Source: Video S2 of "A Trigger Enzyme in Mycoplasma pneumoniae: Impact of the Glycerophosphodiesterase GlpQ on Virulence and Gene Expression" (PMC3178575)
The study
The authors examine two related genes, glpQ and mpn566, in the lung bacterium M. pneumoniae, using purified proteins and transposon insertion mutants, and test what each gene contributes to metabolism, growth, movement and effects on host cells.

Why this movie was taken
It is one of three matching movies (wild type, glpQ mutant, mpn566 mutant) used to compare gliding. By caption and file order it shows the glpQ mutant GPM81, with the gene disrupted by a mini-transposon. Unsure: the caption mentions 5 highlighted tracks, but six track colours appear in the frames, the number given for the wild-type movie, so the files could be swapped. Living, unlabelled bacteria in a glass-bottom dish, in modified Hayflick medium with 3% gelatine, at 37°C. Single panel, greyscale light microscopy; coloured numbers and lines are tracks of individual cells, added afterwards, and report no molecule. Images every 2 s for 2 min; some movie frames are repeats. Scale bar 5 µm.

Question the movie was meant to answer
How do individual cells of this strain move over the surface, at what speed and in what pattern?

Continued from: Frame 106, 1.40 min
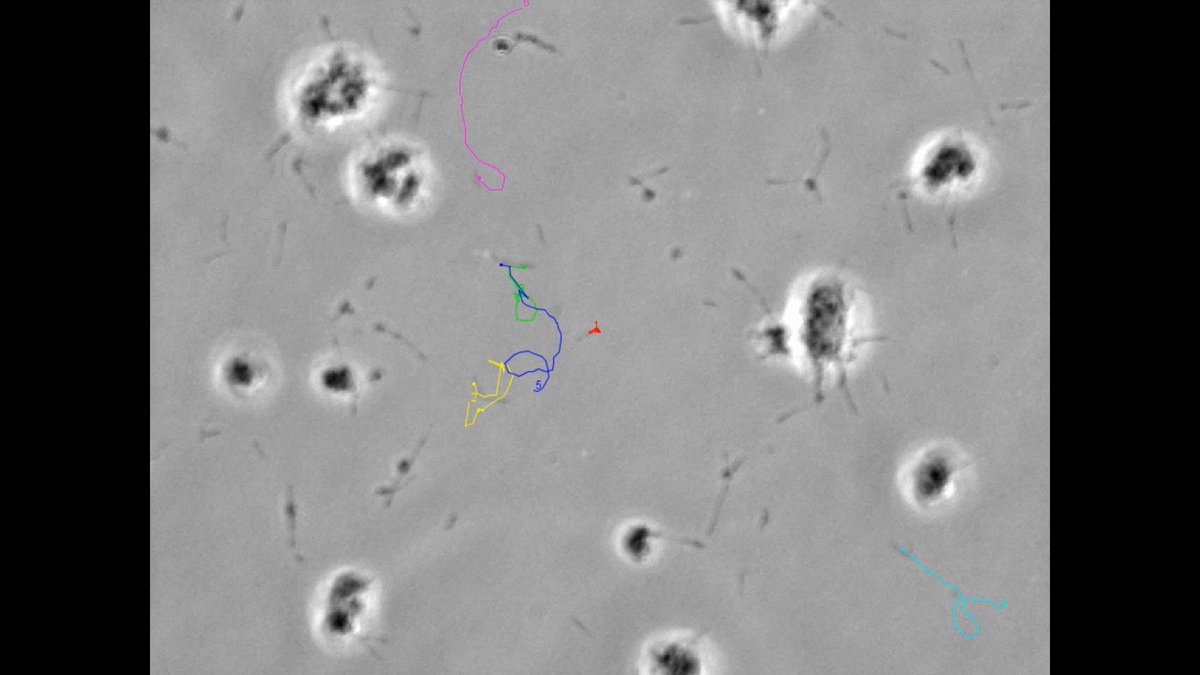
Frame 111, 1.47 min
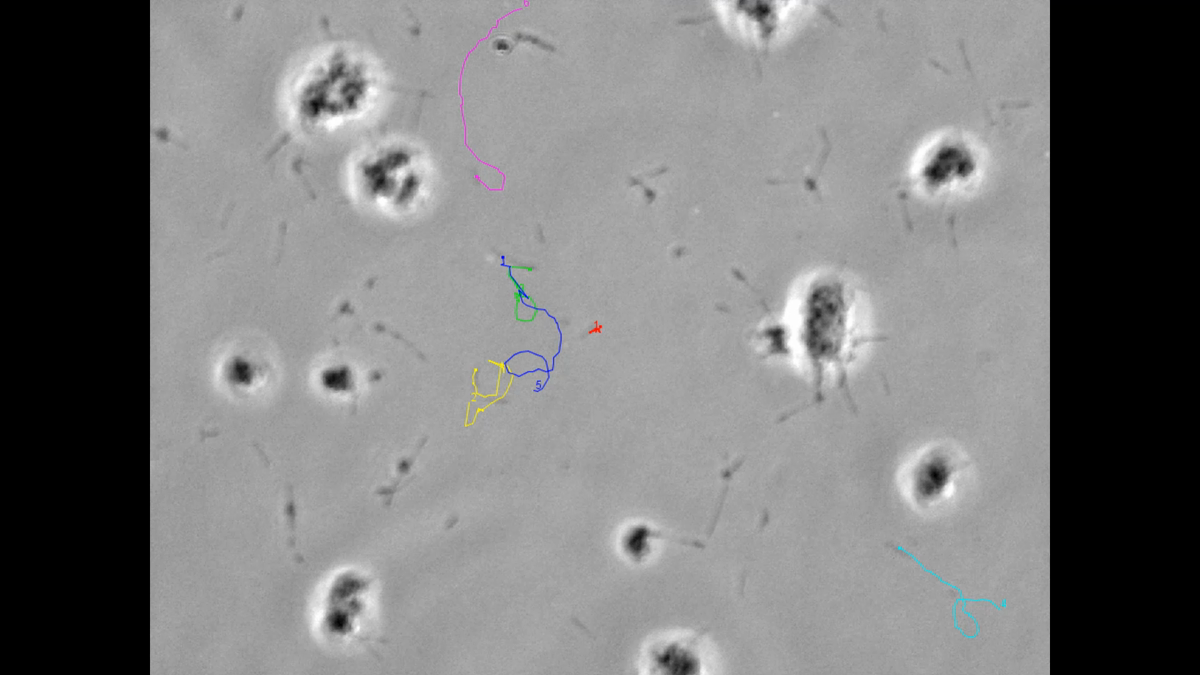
The cells keep switching between gliding and pausing independently, and cell 2 is now the only tracked cell making clear progress. It leaves its brief halt and glides about 1.4 µm in roughly 4 s, near 0.35 µm/s and evenly. Its gentle arc carries it back toward glass it visited earlier. A restart at ordinary speed suggests that its gliding machinery stayed intact during the halt, with adhesin pulling only temporarily unproductive.

Cell 4 does the opposite: after its straight run at about 0.3 µm/s it nearly stops, advancing only about 0.3 µm. A straight, fast run therefore does not protect a cell from stalling. Cell 6 remains paused after its U-turn, with at most a slight creep.

The marks for cells 3 and 5 drift to about 3 µm apart on the bent filament, as expected if two cells lie end to end and separate slowly. An untracked filament near the upper aggregates probably moves a short distance. Cell 1's mark shifts by about 0.5 µm at the end, still too little to call gliding, and the aggregates stay anchored.

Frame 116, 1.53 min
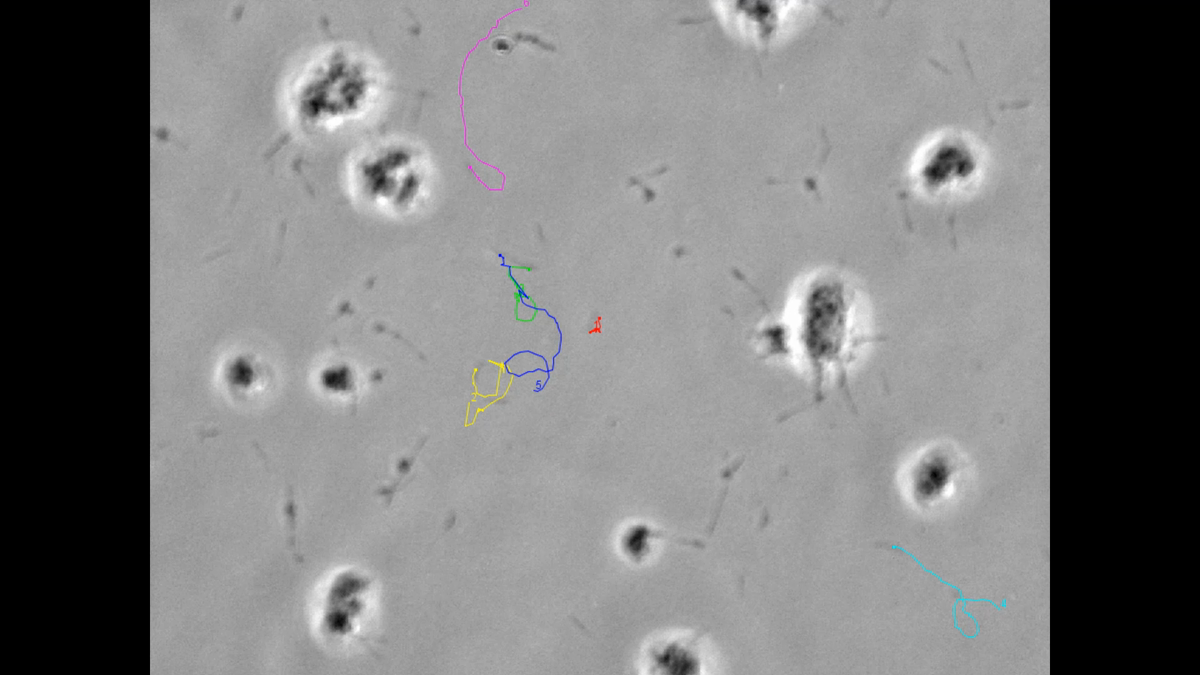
Cells 6 and 2 swap states: cell 6 comes out of its pause while cell 2 stops again after its short arc. Cell 6 advances about 1 µm, mostly in the last 2 s, so it reaches roughly 0.3–0.4 µm/s, close to its early gliding speed. It continues straight along the heading it had when it left the U-turn. Its front probably kept its orientation through the pause, which fits adhesins losing productive pulling without the cell body being reset or detached.

Cell 1 is beginning to leave its long standstill. Its mark moves about 0.8 µm in the same direction as its small shift just before, instead of scattering around one point, and its body swings from slanting to upright at the same time. A pivot contributes, but this is probably the start of a run.

Cell 4 creeps about 0.6 µm along its old heading. The mark for cell 5 shifts by about 0.5 µm while that for cell 3 stays put, about 3 µm away.

An untracked short cell swings to a steeper angle almost in place, probably turning about a remaining contact. The aggregates stay anchored.

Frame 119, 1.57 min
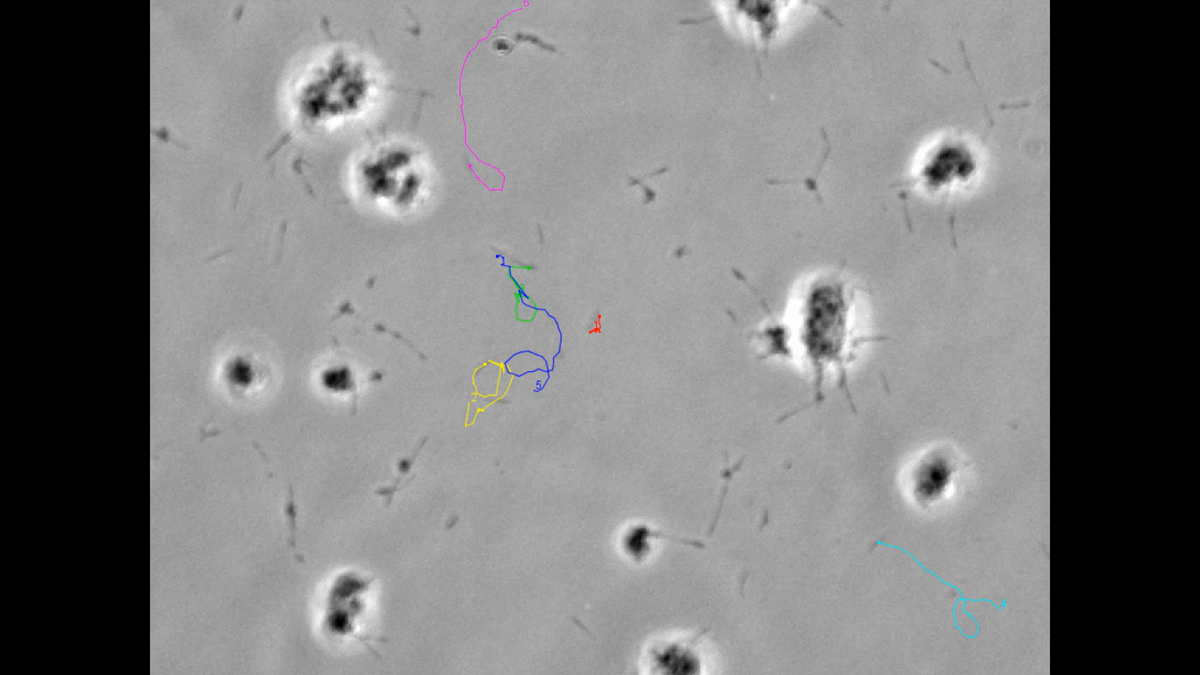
Cells 4 and 2 restart together while cell 6, which had just come out of its pause, makes almost no further progress. Cell 4's mark advances about 1.5 µm in one 2 s step. This is faster than any of its earlier steps, but its filament tilts to a new angle at the same time, so a swing of the body probably adds to gliding of about 1 µm. Cell 2 moves about 1 µm and nearly closes its loop, curving the same way as before its halt. In both cells the leading end probably stayed attached while productive pulling lapsed, so the stalls at 1.47–1.53 min were reversible.

Sharper focus now shows two thin filaments lying end to end through the cell 3 and cell 5 marks, together about 5 µm long. This favours two cells touching over opposite ends of one body; neither mark moves much.

The same focus change makes other filaments look newly arrived, so I would not count them as attachments. Cell 1 shifts only slightly and the aggregates stay anchored.

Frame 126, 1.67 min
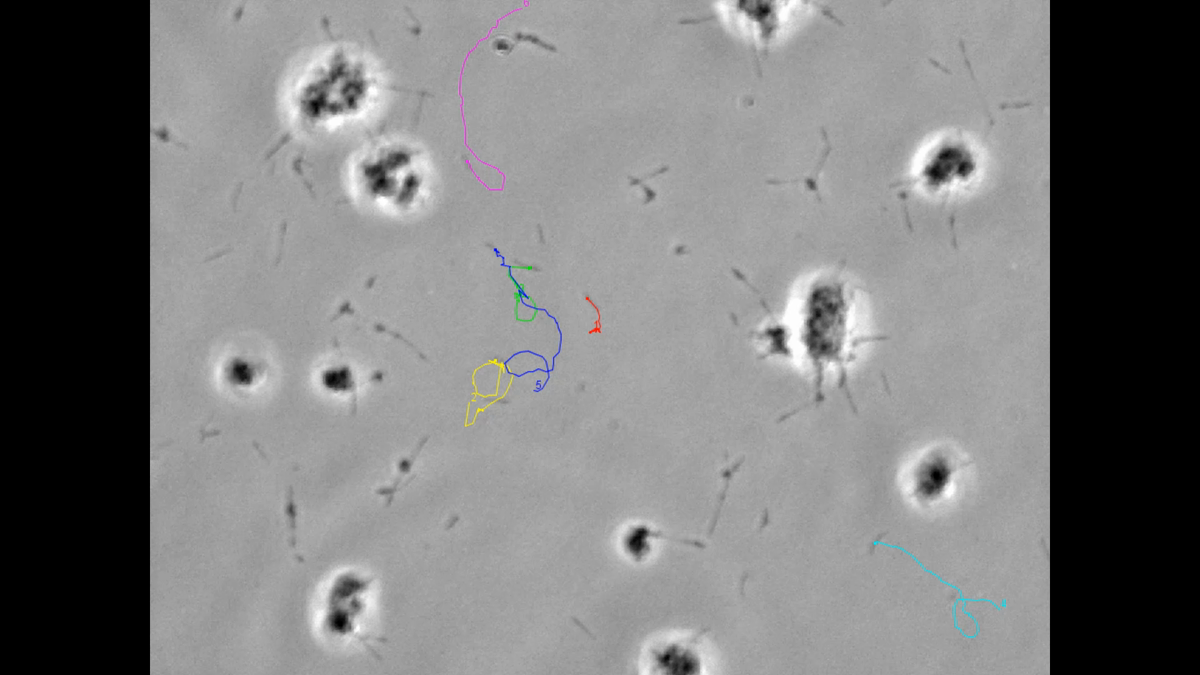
Cell 1 finally glides clearly, so its long standstill was a reversible stall and it was never permanently anchored. It advances in three similar steps, about 2 µm in 6 s or 0.35 µm/s, with its filament lying along the path behind it. Its gently curved path leaves the jiggling site instead of scattering around it, as expected for directed pulling rather than Brownian movement about a tether. The small directed shift at 1.53 min was therefore probably the start of this run. The onset could reflect release of a second contact or adhesins regaining coordinated pulling; neither is visible.

The earlier gliders are slow or idle. Cell 6 covers about 1 µm and then creeps, cell 4 moves under 0.5 µm, and cell 2 pauses before adding about 1 µm as it closes its loop. The marks for cells 3 and 5 draw slightly further apart, to nearly 4 µm, with a filament at each, so two cells are separating. The aggregates stay anchored.

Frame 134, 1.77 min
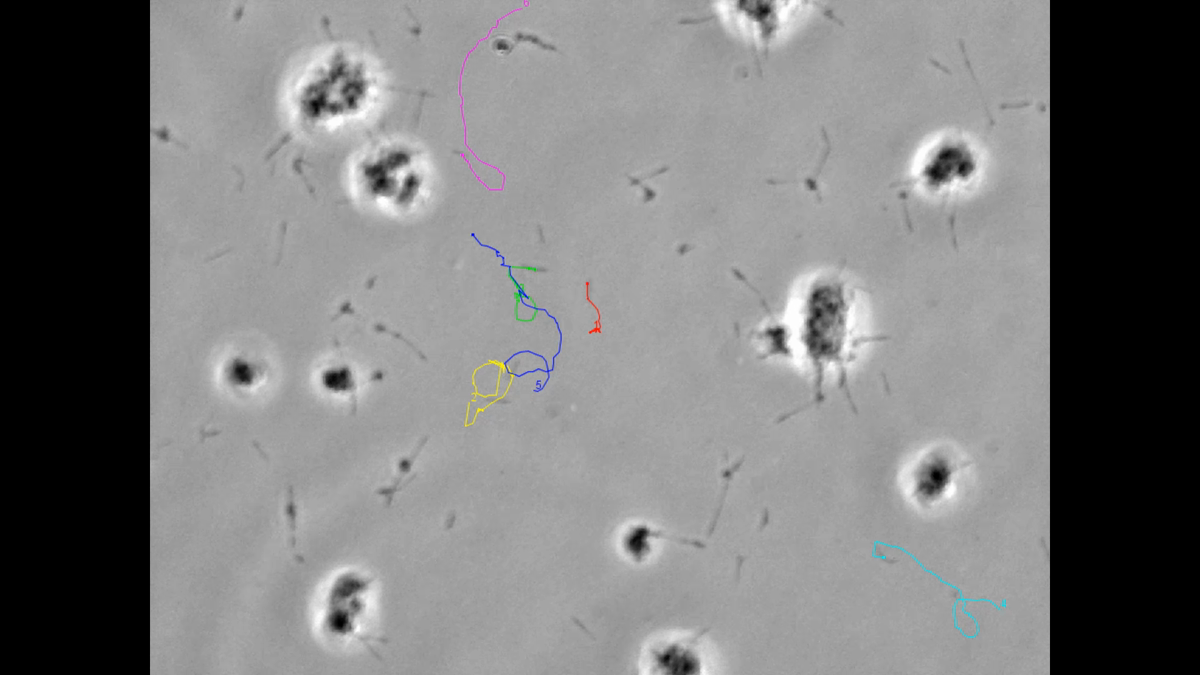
Gliding spreads to cells that had been slow or stalled, again with each cell switching on its own schedule. Cell 5 covers nearly 3 µm over three steps at roughly 0.3–0.6 µm/s, fastest at the end, leaving cell 3 in place with its own filament. The marks are now about 7 µm apart, so these are plainly two cells. Their contact did not permanently trap cell 5, although cell 3 remains stalled.

Cell 1 pauses, then advances over 1 µm in the last 2 s, so its start was genuine and its gliding comes in bursts, probably as adhesins regain coordinated pulling. Cell 2 also moves: its faint body travels about 2 µm past the closing point of its loop and onto glass that cell 5 crossed earlier, where the drawn trails partly hide it.

Cell 4 covers about 2 µm while turning sharply, in the same sense as its first loops. Its body also swings, so pivoting probably contributes. Cell 6 creeps. An untracked filament near the lower aggregates, still since about 0.8 min, shifts over 1 µm with its thicker end in front; the aggregates stay anchored.

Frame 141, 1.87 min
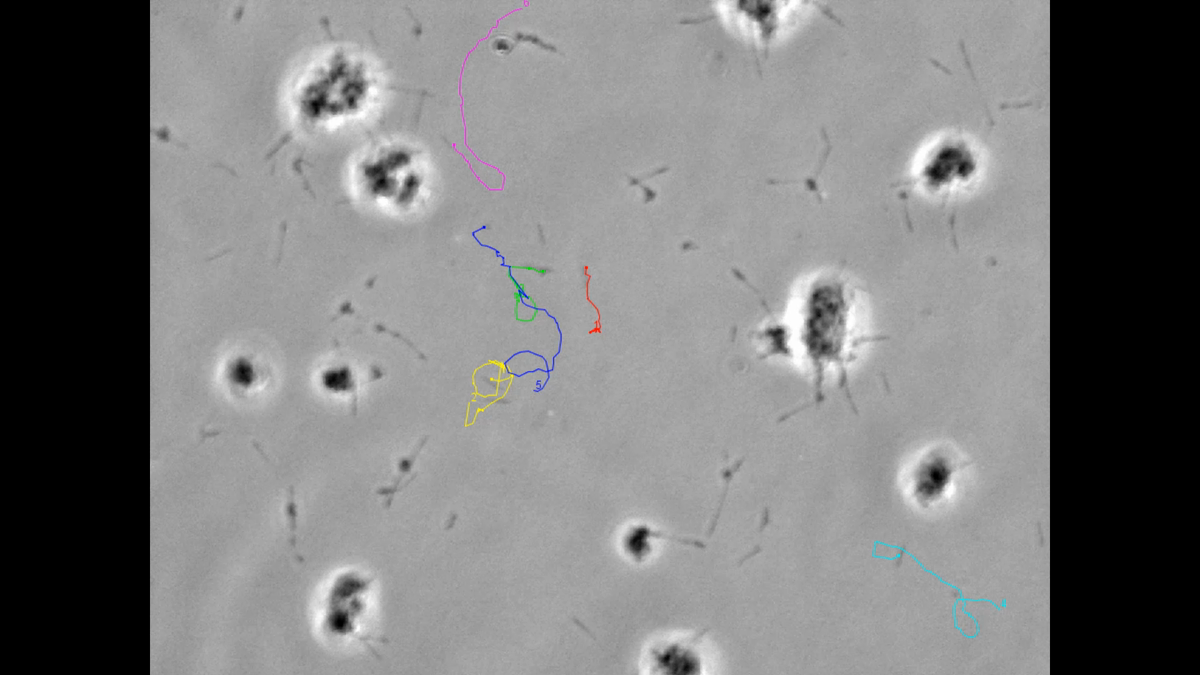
Gliding picks up further, and the runs now come with sharp turns. Cell 2 swings back across the inside of its own loop at about 0.35 µm/s, covering just over 2 µm in steady steps with its body following. Cell 4 makes a U-turn in its first-loop sense, and its filament rotates with it as it covers about 1.5 µm. Cell 5 barely moves for about 4 s, then advances just over 1 µm in the last 2 s on a sharply different heading.

A stall therefore does not always preserve direction. The leading organelle can probably swing or rebind at a new angle before productive pulling resumes, though a pivot of the whole body is also possible.

Cell 1 glides on nearly 2 µm at about 0.3 µm/s, and cell 6 resumes at over 0.2 µm/s along its old heading. Cell 3's mark shifts about 1 µm along its filament. The untracked filament near the lower aggregates reorients and glides on, while the aggregates stay anchored.

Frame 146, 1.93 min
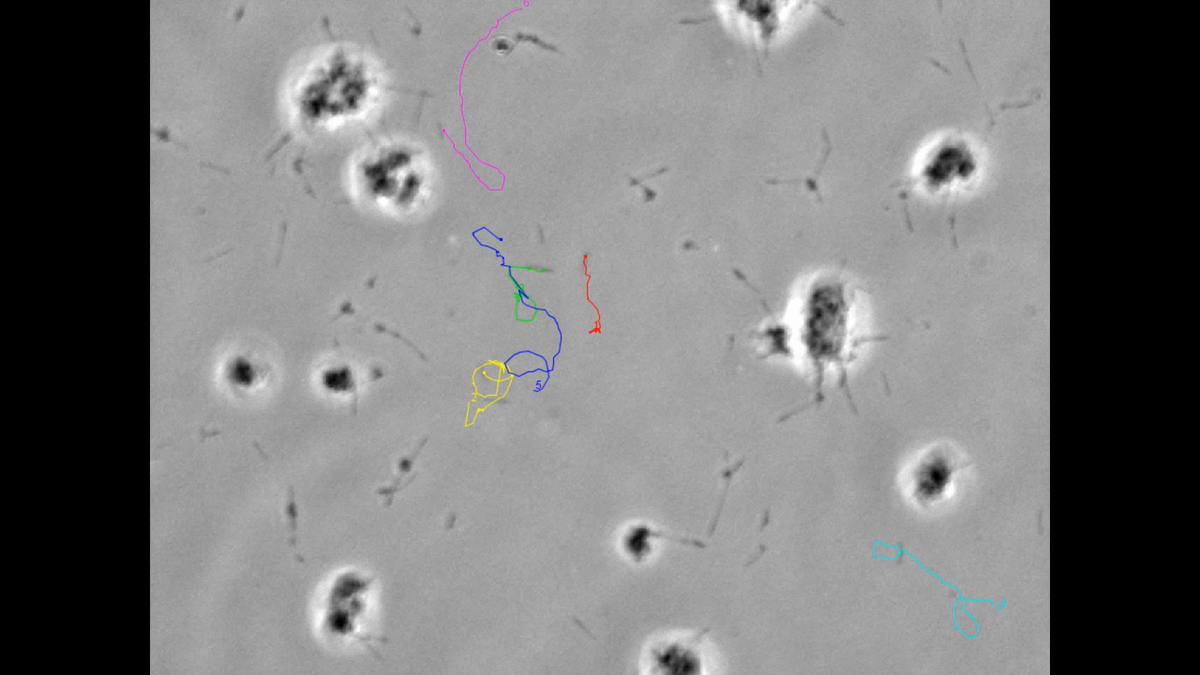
Most tracked cells are now gliding at the same time, and they show both ways of leaving a slow phase: keeping the old heading or swinging to a new one. Cell 6 picks up to about 0.4 µm/s and covers over 1.5 µm nearly straight along the heading it has held since its U-turn, so its front was probably still aligned. Cell 5 instead completes a U-turn, moving nearly 2 µm in 2 s and then slowing sharply. That step is too fast for its usual gliding, so a swing of the body or a shift of the mark probably adds to it. It turns opposite to its early loop, which again argues against a fixed bend in the organelle.

Cell 1 glides at about 0.3 µm/s, now less in bursts. Cell 2 curves on inside its old loop at about 0.25 µm/s. Cell 4 pauses after its U-turn and cell 3 shifts only slightly.

The untracked filament in the lower part of the field advances a little, still led by its thicker end. The aggregates stay anchored.

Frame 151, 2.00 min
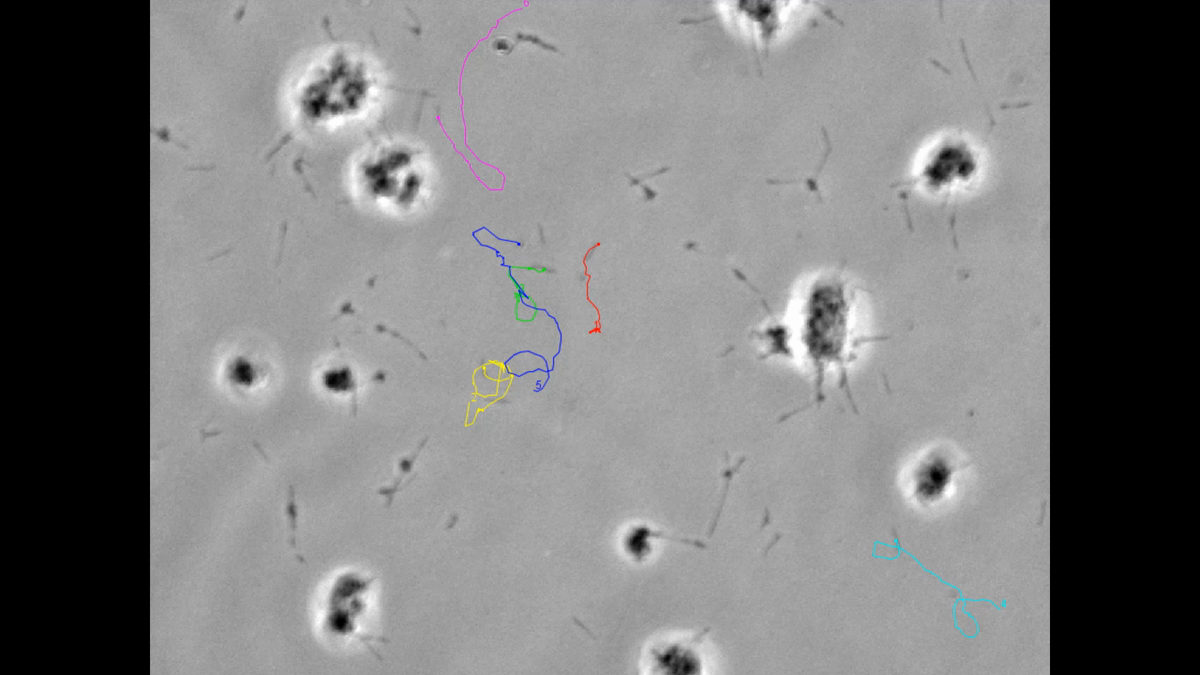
The two-minute record ends with the cells still alternating between runs and pauses, each on its own schedule. Cell 5 glides about 1.5 µm in 2 s along its post-U-turn heading, then almost stops. Cell 1 speeds up to over 0.4 µm/s while curving, with its filament lying along the path just taken. This fits a steering front and a following body. Cell 6 holds about 0.3 µm/s on its old heading. Cell 4 restarts after its pause, covers over 1 µm and crosses its own track, while cells 2 and 3 are nearly stalled. One untracked filament in the lower part of the field glides about 1 µm, and the aggregates never move.

Adhesion is therefore common but productive pulling is intermittent, probably because adhesin binding and release lapse out of coordination. Turning limits dispersal: cell 2 finishes about 3.5 µm from its start despite a track several times longer, whereas cell 6 ends some 13 µm away and cell 5 about 14 µm. Whether glpQ loss alters this behaviour requires the companion movies and more cells.

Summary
*M. pneumoniae* probably glides by cycles of binding, ATP-powered pulling and release by the P1 adhesin complex at a polar attachment organelle; none of these molecules is visible here. Single cells alternated between runs, turns and stalls. Cells 4, 5 and 6 were gliding by 0.17 min. Cell 3 looped early (0.27–0.44 min) and then mostly stalled. Cells 4 and 5 circled until about 0.71 min, then straightened. Cell 6 made a U-turn near 1.24 min, paused, and resumed at 1.53 min. Cell 1 jiggled until about 1.5 min and then glided to the end. Cells 3 and 5 met near 1.31 min, which makes identities and the fast jump there unreliable; they were two separate cells again by 1.77 min.

Many untracked filaments and all the aggregates stayed attached without travelling, so adhesion alone does not produce gliding. Yet at least six untracked cells also glided. Net displacement was 12–14 µm for cells 4, 5 and 6, 8.5 µm for cell 1 and about 3.5 µm for cells 2 and 3.

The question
Partly answered. The movie shows gliding pattern clearly: curved runs, loops and U-turns broken by stalls, set cell by cell (0.71, 1.40 and 2.00 min). Path length over the full two minutes, pauses included, gives roughly 0.25–0.3 µm/s for cells 4 and 6. Cell 5 averaged about 0.33 µm/s before the ambiguous contact, and cell 1 about 0.3 µm/s once moving.

In the companion wild-type movie, six tracked cells averaged about 0.28 µm/s overall against about 0.24 here, and typical speed during moving steps was the same, near 0.35 µm/s. Wild-type tracks reached farther (8–27 µm net, against 3.6–14 µm), so any difference here lies more in stalling and turning than in running speed. Both sets fall within wild-type rates from other work (0.2–0.5 µm/s depending on strain, PMC8498583).

This comparison is only suggestive: six chosen cells per movie may not represent either population, and 2 s sampling, mark jumps and pivots blur speeds. The other two movies carry the track counts their captions give, so this file is probably the glpQ mutant with a miscounted caption, but that is not proven.

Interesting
1. A cell stalled for about 1.5 min can start gliding at ordinary speed (cell 1, 1.53–2.00 min). Stalling may reflect unproductive adhesin binding or a second anchor. The switch is certain, its cause is not. Test: image a fluorescent organelle protein together with surface contacts, and vary sialylated ligand density or add free sialyllactose.

2. Turning sense persists and then reverses (cell 6 at 1.24 min; cell 5, early loop versus the U-turn at 1.87–1.93 min). This argues against a fixed organelle bend and suggests a front that can shift its pull. I am moderately sure, since cell 5's identity is uncertain after contact. Wild-type tracks in the companion movie also bend both ways, so this is probably not a mutant trait. Test: track organelle angle against path curvature at higher frame rate.

3. Cells join and leave stationary groups. A thin filament parted from a thick-bodied cell at 0.33 min and glided away alone; another left the side of an aggregate, and a third glided up to a branched, immobile cell near 0.5 min and stayed. The events are clear, but whether the parting was division or mere separation is not. Aggregates may therefore exchange cells with the glass as well as grow in place. Test: combine DNA and organelle labels with hours-long imaging.

